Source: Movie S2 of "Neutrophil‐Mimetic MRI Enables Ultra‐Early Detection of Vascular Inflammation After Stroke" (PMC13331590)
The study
The authors make micrometre-sized iron oxide particles (MPIOs, about 1.08 µm) coated with antibody against E-selectin, an adhesion molecule of activated endothelium, and test them as MRI probes in mouse models of brain inflammation and stroke, and on cultured cells under flow.

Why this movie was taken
It is one of four conditions of a flow adhesion assay (TNF-treated or unstimulated cells; anti-E-selectin or control IgG particles). By its caption, this one shows mouse brain endothelial cells (bEnd.3) given murine TNF-α (100 ng/mL, 18 h) to induce E-selectin, with MPIOs carrying control IgG (25 µg/mL iron). The file number does not match the caption's file number, so the TNF condition rests on the caption alone. Single brightfield view, 20x objective, no fluorescent marker. Unidirectional flow, shear stress 4 dyn/cm². One image every 5 s for 5 min; printed clock 00:00 to 05:00 (min:s). Scale bar 20 µm.

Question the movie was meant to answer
How do IgG-coated particles behave over TNF-treated endothelial cells under flow, and do any stay on the cells?

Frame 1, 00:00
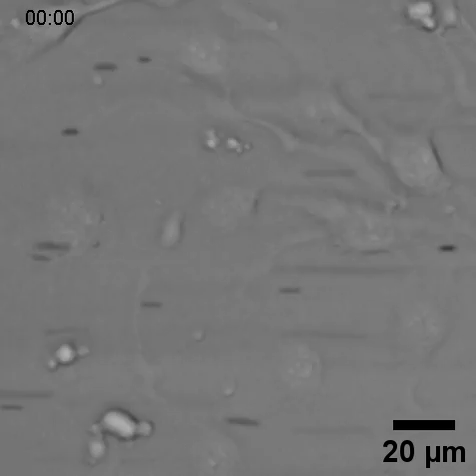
These mouse brain endothelial cells (bEnd.3) model the inner lining of a cerebral vessel. In inflamed endothelium, TNF-α signals through NF-κB to switch on E-selectin, which projects into the lumen and catches passing leukocytes. Anti-E-selectin particles exploit that display. The control IgG here should not recognise it, so this condition asks whether an activated surface holds particles non-specifically, through charge, Fc contacts, trapping at rough spots or uptake. E-selectin is not visible in brightfield, so activation is taken from the caption.

The cells lie flat and spread, with pale granular nuclei, faint borders and some elongated, ridged cells. The few bright, rounded bodies with small blebs beside them are probably loosely attached or dying cells.

Most visible particles are in transit: iron oxide absorbs light, and each particle is smeared into a dark streak along the flow axis during the exposure. Streak lengths differ, as expected in shear, where particles close to the cells travel slowest; the short, dark streaks are probably near the monolayer and the long, faint ones higher up. A couple of compact dark specks beside one nucleus, at mid-height near the upstream or downstream edge, could be held particles or cell granules. Only persistence across the 5 s intervals can show retention.

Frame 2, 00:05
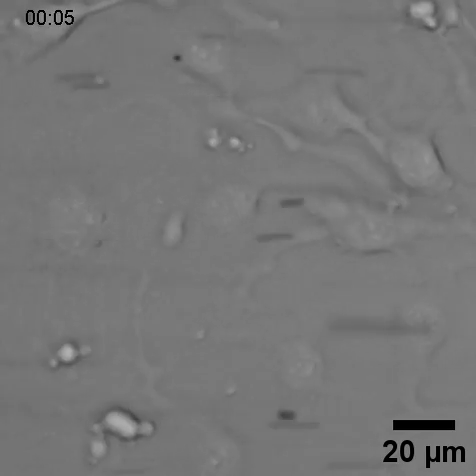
The particles keep washing over the endothelium rather than collecting on it: every streak from 00:00 is gone and a new set has replaced it. That turnover fits the flow. At 4 dyn/cm², a freely moving micrometre-sized bead even close to the cells should travel on the order of 100 µm or more per second, so it crosses this roughly 150 µm field well within 5 s. The broad, short dark mark low in the field is probably a slower clump or an out-of-focus bead.

One particle behaves differently. Beside the nucleus of an upper cell, a compact, dark, unsmeared dot has appeared where there was none, so this bead was nearly stationary during the exposure. It may have touched down through a weak, non-specific contact, but one frame cannot separate a pause from firm arrest.

The two specks beside the left-hand nucleus persist, so they are not passing beads, though cell granules remain possible. The rounded bodies also stay attached under this shear.

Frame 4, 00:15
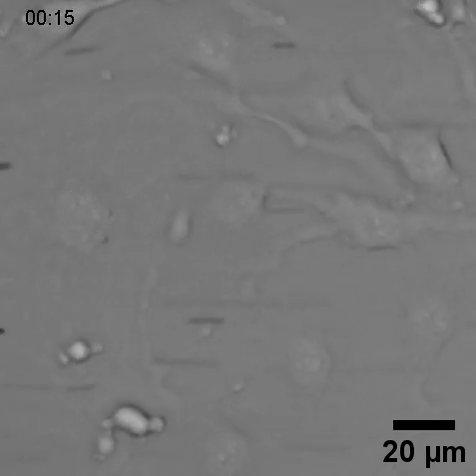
The IgG bead that looked nearly stationary beside the upper nucleus did not arrest: its dot is gone by 00:10 and has not returned at 00:15. It was therefore a brief pause or very slow passage, lasting less than the 5 s sampling gap. Any contact was too weak to hold against the drag, as expected if the antibody has no ligand on these cells. Fresh streaks again replace the old ones, with no build-up.

The two specks beside the left-hand nucleus remain and shift with their cell, so they are attached to it or inside it. They are much fainter than the paused bead, which favours granules over held particles. The whole field shifts by about 3 µm, so this is drift, not cell migration.

Between 00:10 and 00:15 one of two small, bright bodies near the elongated cells disappears from its site. Flow probably stripped off a loosely attached bleb or fragment, though it may have moved against its neighbour; the larger rounded bodies hold.

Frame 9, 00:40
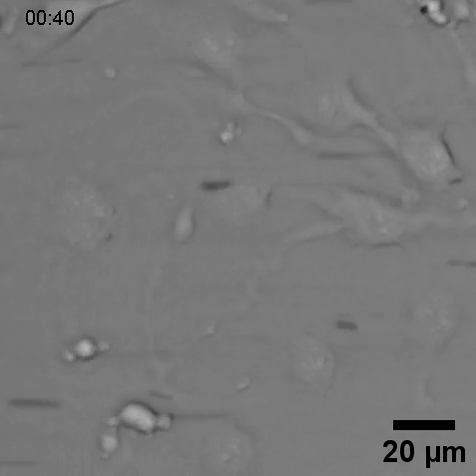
A particle has now been held, but on a rounded body rather than on the flat endothelium. At the bright, blebbed cluster at the upper edge of the field, a compact dark spot appears at 00:30 and is still there at 00:35 and 00:40. It moves with the cluster as the field drifts, so this is attachment for at least 10 s, far beyond a passing bead's transit time. Its darkness and size fit a single MPIO or a small clump.

The site suggests non-specific capture: a rounded, probably dying cell projects into the flow, where it can intercept beads, and its crevices or altered surface may trap them. Fc contacts are also possible, and the movie cannot identify the bond.

The lone and largest rounded bodies are creeping: since 00:00 they have moved about 2 µm farther along the flow axis than the flat cells, so they are loosely anchored or actively moving.

Over the spread cells, short dark marks at 00:25 to 00:35 show slow beads, probably close to the surface, but none persists into the next image. The monolayer still gathers no visible new particles.

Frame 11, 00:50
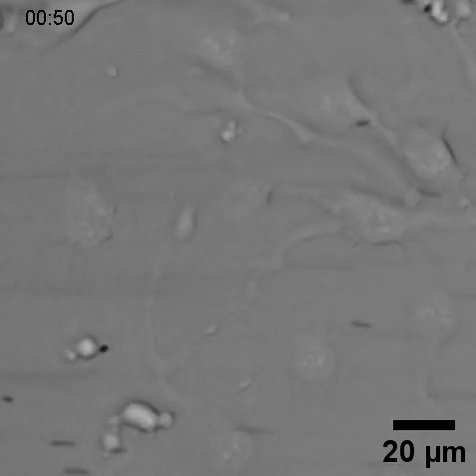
A second rounded body now seems to be catching a particle, again where a cell or fragment projects into the stream rather than on the spread endothelium. At 00:50 a compact, very dark, unsmeared spot sits on the small bleb of the lone rounded body at the lower left, hiding a bleb that was pale and bare at 00:45. Its darkness matches the particle held on the upper cluster, so an MPIO or small clump is likely. This is a single image, however, and a brief pause like the one at 00:05 remains possible.

The upper cluster has kept its particle through 00:45 and 00:50, at least 20 s against the drag, so that bond is firm. The largest rounded body holds no clear particle, so projection alone may not suffice: local surface changes or chance encounters probably matter too.

Over the flat cells, short dark marks again come and go without persisting, so the TNF-treated monolayer still retains no visible new IgG beads.

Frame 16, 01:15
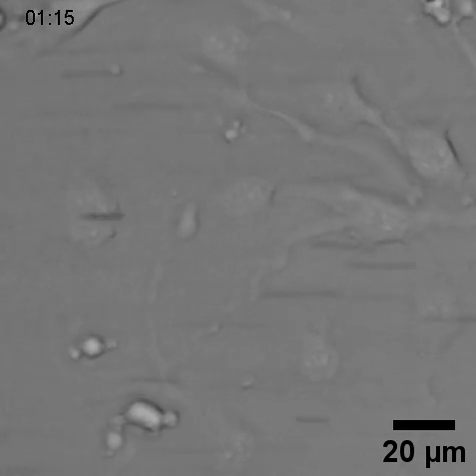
The IgG beads make mostly brief contacts, but the raised upper cluster keeps its particle. The bead at the lone rounded body had left by 00:55, exposing the same pale bleb, so this was a pause or slow passage of under 10 s rather than capture. At the upper cluster the compact, very dark spot is still present at 01:10, a contact of at least 40 s. Over that time it moves to the edge of the view along with its lobe, as the field drifts and the cluster shifts. At 01:15 only a dark sliver remains at the edge, so the particle has probably been carried out of view; detachment is not shown.

At this shear, drag on a 1 µm bead touching a flat wall should be only about 4 pN, so even a modest non-specific contact could resist it. Other compact dark marks, near the elongated cells at 01:05 and beside the largest rounded body at 01:10, are each gone by the next image. The spread endothelium still retains no visible new beads, consistent with IgG lacking a ligand here.

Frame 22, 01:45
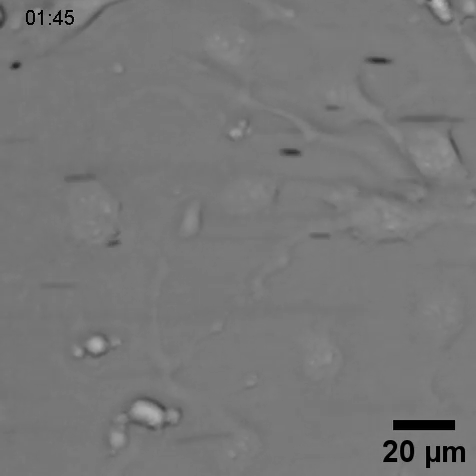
The IgG beads keep passing close to the cells without being captured, and their supply is uneven from image to image. At 01:45 several short, very dark marks lie over or beside the endothelium, after few at 01:35 and mostly long streaks at 01:15. Such marks were as numerous at 00:00, 00:30 and 01:30, so this is probably chance variation in the few beads caught in each image, not a growing slow layer. Dense iron oxide beads this size should sink roughly 0.5 µm/s, but no steady rise in near-wall beads is seen.

Closeness is not producing adhesion. Two compact dots at 01:25 are gone by 01:30, and marks around the largest rounded body at 01:30 are gone by 01:40. A bead near the elongated cells at 01:40 and another almost in its place at 01:45 are both smeared and several micrometres apart, so they are probably different moving beads. The near-stationary dot at the upstream or downstream edge, and the dark mark over the specks by the left-hand nucleus, are new at 01:45 and need a later image. Lack of a matching ligand, rather than lack of encounters, increasingly explains the bare monolayer.

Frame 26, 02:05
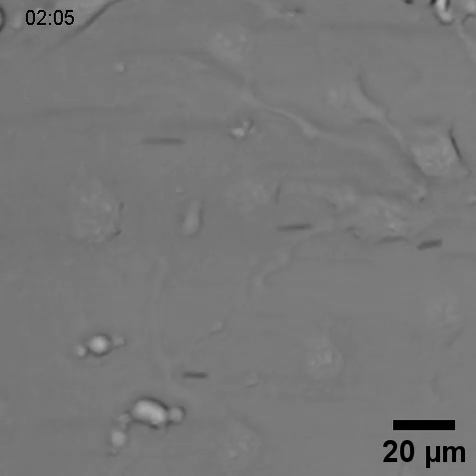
The IgG beads keep meeting the spread cells without clear capture, while the raised upper cluster again shows a held particle. On the same flank that carried one earlier, a very dark spot re-enters the view from 01:50 and is still there at 02:05. It may be the same bead, carried out of view and back as the cluster moves, or a second one.

The near-stationary dot and the mark over the left-hand specks, both new at 01:45, are gone at 01:50, so neither was an arrest. A compact dot at the edge of a nucleus at 01:55 and another over the elongated cells at 02:00 each vanish within one interval: pauses or slow passages, not lasting bonds.

Some short streaks near the raised cells are tilted, in opposite senses at 01:55 and 02:05. Near-wall flow is probably bending around the cell bodies, and such relief could slow beads without any molecular bond.

One faint speck at the tapered tip of an elongated cell persists through 02:05. It was already there at 00:05 and is paler than beads, so it is probably part of the cell.

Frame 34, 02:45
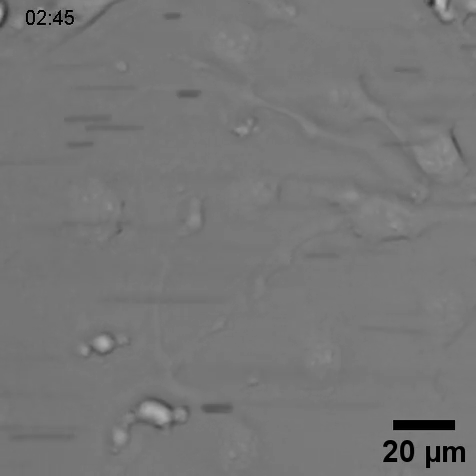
The IgG beads still make only fleeting contacts with the spread TNF-treated cells, although supply continues: at 02:45 several streaks cross the field. Compact marks over spread cells at 02:10, near the lower nucleus at 02:25 and over an elongated cell at 02:30 are each gone in the next image, so the beads paused there or skimmed slowly past.

The capture that lasts is again on a raised body. The upper cluster carries its very dark spot in every image from 02:10 to 02:45, on the same flank as before, so a bead or small clump is held there against the drag. By contrast, at 02:40 a dark spot sits on the shoulder of the largest rounded body, and by 02:45 that shoulder is bare. That bead was probably slowed by the obstacle or touched it weakly, and drag then carried it on.

At 02:45 streaks range from under 10 to about 40 µm, so, at equal exposure, bead speeds differ several-fold, as expected at different heights in shear. Slow beads near the surface therefore keep reaching the endothelium, and I see no new retention on the flat cells.

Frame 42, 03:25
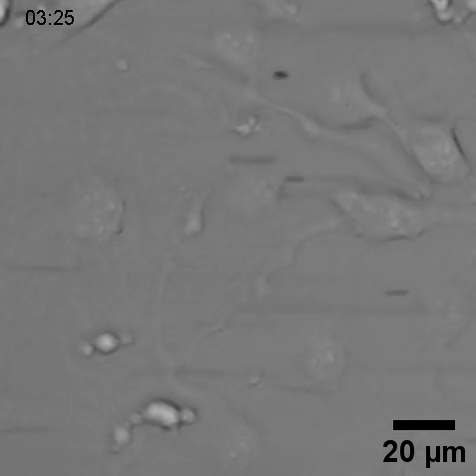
More slow IgG beads reach the spread endothelium and again leave nothing attached there. A compact dot over the spread cells at 02:55 is gone by 03:00. At 03:05 several short, dark marks lie over and between the cells, and by 03:10 they have gone and the streaks are longer. Images differ this much throughout, so this is probably chance in which beads happen to be caught. The dark mark touching the left-hand nuclear specks at 03:05 also leaves within one interval. A compact dot near an elongated cell is new at 03:25 and unresolved.

The upper cluster keeps its dark spot through 03:00. At 03:05 only a trace is left at the edge of the view, and by 03:10 it is gone; whether the bead let go or moved out of view with its lobe cannot be told.

The largest rounded body shifts about 2 µm farther along the flow axis than the flat nuclei in this interval, and the lone one almost 1 µm, continuing their earlier creep. They may be yielding to drag on weak adhesions, but the sense of the flow is not visible in the streaks, and active cell movement is possible.

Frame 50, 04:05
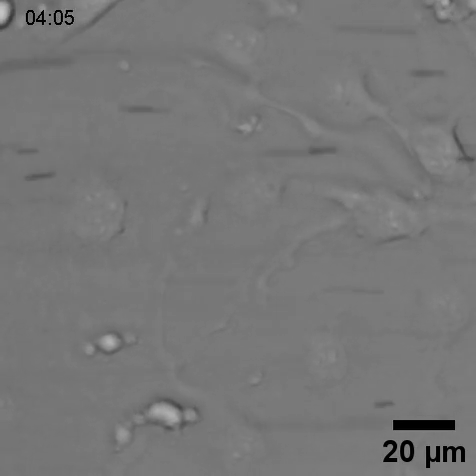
The raised cells are probably steering the IgG beads rather than catching them. Between the lone and the largest rounded bodies, beads leave marks with the same tilt at 03:30, 03:45 and 04:00, and the 03:30 path is clearly curved. This repetition in one place supports my earlier idea that near-wall flow bends around the bodies. The 04:00 bead passes close to the largest body's shoulder, yet by 04:05 no bead remains there.

Spread cells also release, or never hold, what comes near. The dot unresolved at 03:25 is gone by 03:30, and compact marks at 03:40 and 03:45 each disappear by the next view, 5 s later. At these times they share the field with long, faint streaks, so the slow and fast beads probably differ in height or wall contact.

The rounded bodies shift less than 1 µm farther than the flat nuclei now, so their creep has slowed. A dark mark against the cell at the far edge is new at 04:05 and unresolved.

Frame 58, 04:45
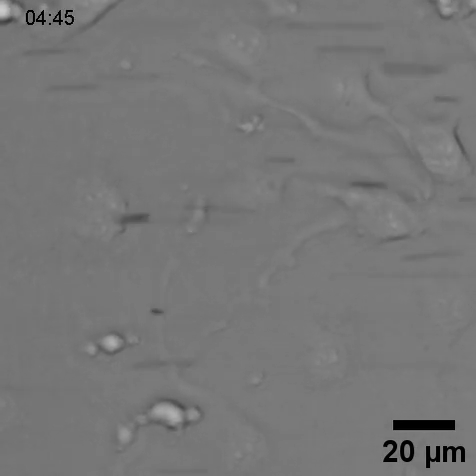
IgG beads still reach the cells without holding on: every compact mark that can be followed over the spread cells is gone in the next image, 5 s later. The closest to a pause is at 04:30, when a very dark, almost unsmeared dot lies a few micrometres from the lone rounded body, probably over the flat cell beside it. It is absent at 04:25 and has left by 04:35. Another short mark between the two raised bodies at 04:20 is gone by 04:25. Slower near-wall flow around these bodies, or a weak, short contact, could explain both.

The mark against the far-edge cell at 04:05 also left, exposing a dark cell border that stays. At 04:45 a bead overlies the specks beside the left-hand nucleus, as at 01:45 and 03:05, but its smear shows it is moving. The raised nucleus may slow passing beads there, or this may be chance. The specks now read as part of a thin, dark line along the nuclear edge, further favouring cell structure over held beads. The compact mark above the lone body at 04:45 is unresolved.

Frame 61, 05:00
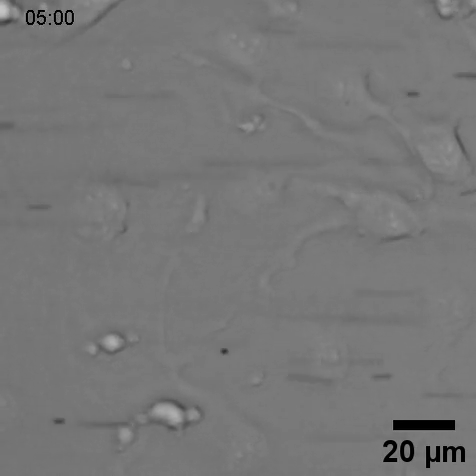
The TNF-treated endothelium ends five minutes of flow with no visible build-up of IgG beads. The bead over the left-hand nuclear specks and the compact mark above the lone rounded body are both gone by 04:50, and the thin dark line along the nucleus is intact, so it belongs to the cell. A group of slow beads near that nucleus at 04:50 also clears within 5 s.

One bead stays open: at 05:00 a round, almost unsmeared dot, absent at 04:55, lies over the spread cells between the lone body and the lower nucleus. It was nearly stationary during the exposure, but with no later image, arrest cannot be told from a pause like the earlier ones.

The only contacts that lasted were on the raised upper cluster, at least 40 s from 00:30 and over a minute up to 03:00, rather than on the flat cells. Low non-specific retention is the simplest reading. Whether E-selectin was present, and would hold targeted beads, needs the other conditions.

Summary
TNF-α normally makes endothelium display E-selectin, which catches leukocytes from flowing blood. IgG-coated particles should lack that ligand, so this condition measures how much the cells hold without targeting. E-selectin is not visible here; TNF treatment rests on the caption.

From 00:00 to 05:00, the spread cells stay attached, while the whole field drifts about 8 µm, and beads pass as dark streaks. In shear, beads nearest the cells should travel slowest, so the varied streak lengths probably reflect different heights. The number of short, dark marks varies from image to image about as chance would give, with no steady rise. Compact dots over the flat cells, as at 00:05, 02:55 and 04:30, are gone in the next image, consistent with pauses or slow passage.

The lasting contact is on a raised, blebbed cluster at the edge of the view. A probable bead stays from 00:30 to at least 01:10, then moves out of view with its lobe. A spot on the same flank is in view from 01:50 to 03:00: the same bead or a second one. No beads accumulate on the flat cells. One nearly stationary dot at 05:00 is unresolved.

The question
The movie largely answers it. IgG beads pass over the spread cells, and none is seen to persist there: each compact dot that can be followed lasts one image, and there is no build-up by 05:00. A probable bead stays on the raised cluster for at least 40 s (00:30 to 01:10) and again for over a minute (01:50 to 03:00), so non-specific holding is rare rather than absent. The 05:00 dot has no later image, and 5 s sampling misses short tethers. One small field cannot give a reliable rate. In the companion movie of anti-E-selectin particles on TNF-treated cells, more than 30 particles are held by the end; only a few targeted particles, and no clear IgG particle, are held on unstimulated cells. That supports low retention here as lack of a matching antibody, although each condition is a single field and E-selectin itself is never imaged.

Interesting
First, the raised bodies creep and reshape. Between 00:00 and 05:00, the lone and largest bodies shift roughly 6 and 7 µm farther along the flow axis than the flat cells, fastest at the start, and the largest becomes arched by 03:25. They may be yielding on weak adhesions or moving actively. The shift is fairly certain, the cause is not, and the sense of flow is not visible. Stop or reverse flow, with actin and death markers.

Second, the longest contacts are on one flank of a raised, blebbed cluster. Altered dying-cell surfaces, Fc contacts or crevices might hold beads. This is one or two probable beads at the edge of the view, so confidence in the cause is low. Count dwell times on annexin V-positive and negative cells, with Fc block and uncoated beads.

Third, beads between the two lower raised bodies repeat the same tilt at 03:30, 03:45 and 04:00. Cell relief may bend near-wall flow and alter bead contact. Confidence in deflection is moderate; any effect on capture is speculative. Track inert beads at high speed over cells of measured height.

